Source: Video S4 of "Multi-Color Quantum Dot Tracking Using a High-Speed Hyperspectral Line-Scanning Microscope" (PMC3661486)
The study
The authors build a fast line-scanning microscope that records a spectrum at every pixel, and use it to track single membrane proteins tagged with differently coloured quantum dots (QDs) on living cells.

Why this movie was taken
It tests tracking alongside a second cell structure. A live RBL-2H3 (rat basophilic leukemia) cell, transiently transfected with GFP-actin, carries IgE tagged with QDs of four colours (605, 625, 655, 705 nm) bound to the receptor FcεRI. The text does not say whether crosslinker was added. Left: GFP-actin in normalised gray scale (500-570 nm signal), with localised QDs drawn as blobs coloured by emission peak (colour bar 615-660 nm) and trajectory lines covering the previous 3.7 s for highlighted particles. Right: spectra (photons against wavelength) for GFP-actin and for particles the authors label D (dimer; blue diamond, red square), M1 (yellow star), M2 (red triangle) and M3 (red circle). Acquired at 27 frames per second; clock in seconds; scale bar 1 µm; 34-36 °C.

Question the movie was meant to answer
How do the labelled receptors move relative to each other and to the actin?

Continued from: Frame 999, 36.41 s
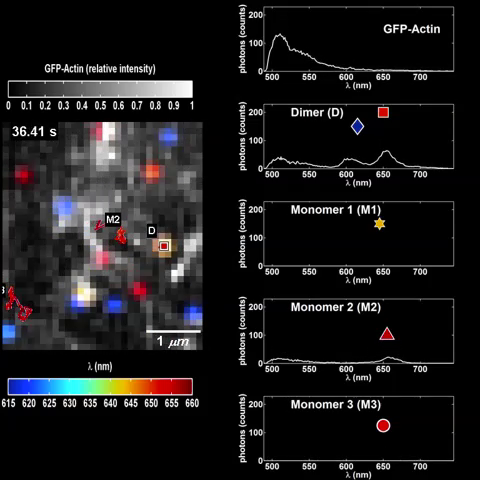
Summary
FcεRI receptors move in the membrane of this RBL-2H3 cell above a remodelling actin cortex, with quantum dots on bound IgE reporting their paths. M1 wandered widely, stayed near M2 from about 4.3 to 4.9 s and passed it again near 6.5 s without visibly binding, and was lost at about 6.9 s. D's two differently labelled IgEs shifted together between about 2.5 and 5.4 s and again, by about 0.4 µm, between 23.2 and 26 s; otherwise they stayed in zones of 0.1–0.3 µm. One peak or the other often dimmed and returned in place, fitting blinking by a lasting pair. M2 remained confined until about 24.6 s, moved 0.7 µm in under half a second and then wandered, pausing again around 35–36 s, though its identity is uncertain after about 25.5 s. M3 entered at 25.9 s, diffused, and was lost at 35.82 s. Actin streaks appeared from 6.4 s, curled into a loop by 20.94 s and lost its hollow by about 24.6 s; a strand grew beside D from 27 s. No degranulation or signalling was visible.

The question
The movie answers partly. It is fairly clear on receptors relative to each other: D's IgEs shared paths (2.5–5.4, 23.2–26 s) and stayed together through blinking of either dot (9.0–9.9, 13.72–14.08, 26.63 s), while M1 and M2 met and parted (4.3–6.9 s). D was mostly slower than M1 or M3, but confined M2 (8.83, 20.94 s) shows that low mobility does not identify a dimer. After 33 s D's short-wavelength peak weakens and shifts, so its late pairing is less secure.

It is weak on actin. Visible bundles changed beside M2 without releasing it (12.18, 23.20 s), D was slow in sparse actin (18.60 s) and stayed slow when a bright strand formed beside it (28–33 s), and the receptor labelled M2 moved through denser actin (32.90 s). Finer filaments are unresolved, so corralling is neither shown nor excluded.

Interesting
1. M2 switched from confinement to rapid movement near 24.6 s. A membrane partner, perhaps unlabelled, may have let go, or a fine cortical barrier opened. I am fairly sure of the escape, since the similar neighbour was still separately visible. I am unsure of the later wandering, because swaps are possible near 25.5, 29.2 and 33.3 s, and unsure of the cause. Change-point analysis of many tracks, with and without actin inhibitors, would test this.

2. D may have a third companion. A faint signal near 700 nm comes and goes at D, clearest at 22–24 s when the 650 nm dot is dim, and is absent from M2. An IgE with a 705 nm dot lying at or near D is my guess. Localising that colour too would show whether it travels with the pair.

3. D crept about 0.5–0.6 µm between 8.83 and 36.41 s, most of it between 23.2 and 26 s. Another slow receptor near the field's edge moved less than about 0.1 µm between 14 and 36 s, so drift of the whole field is unlikely. Local cortical flow or release from one zone into another could carry D. I am fairly sure of the displacement, unsure of the cause. Actin flow mapping would help.

4. The actin loop, hollow from about 19.4 to 24.5 s and then filled, could be a ruffle, a closing membrane cup or a bending bundle. Its shape is fairly certain, its identity is not. A membrane dye with fast 3D imaging, plus a fluid-uptake tracer, would distinguish them.

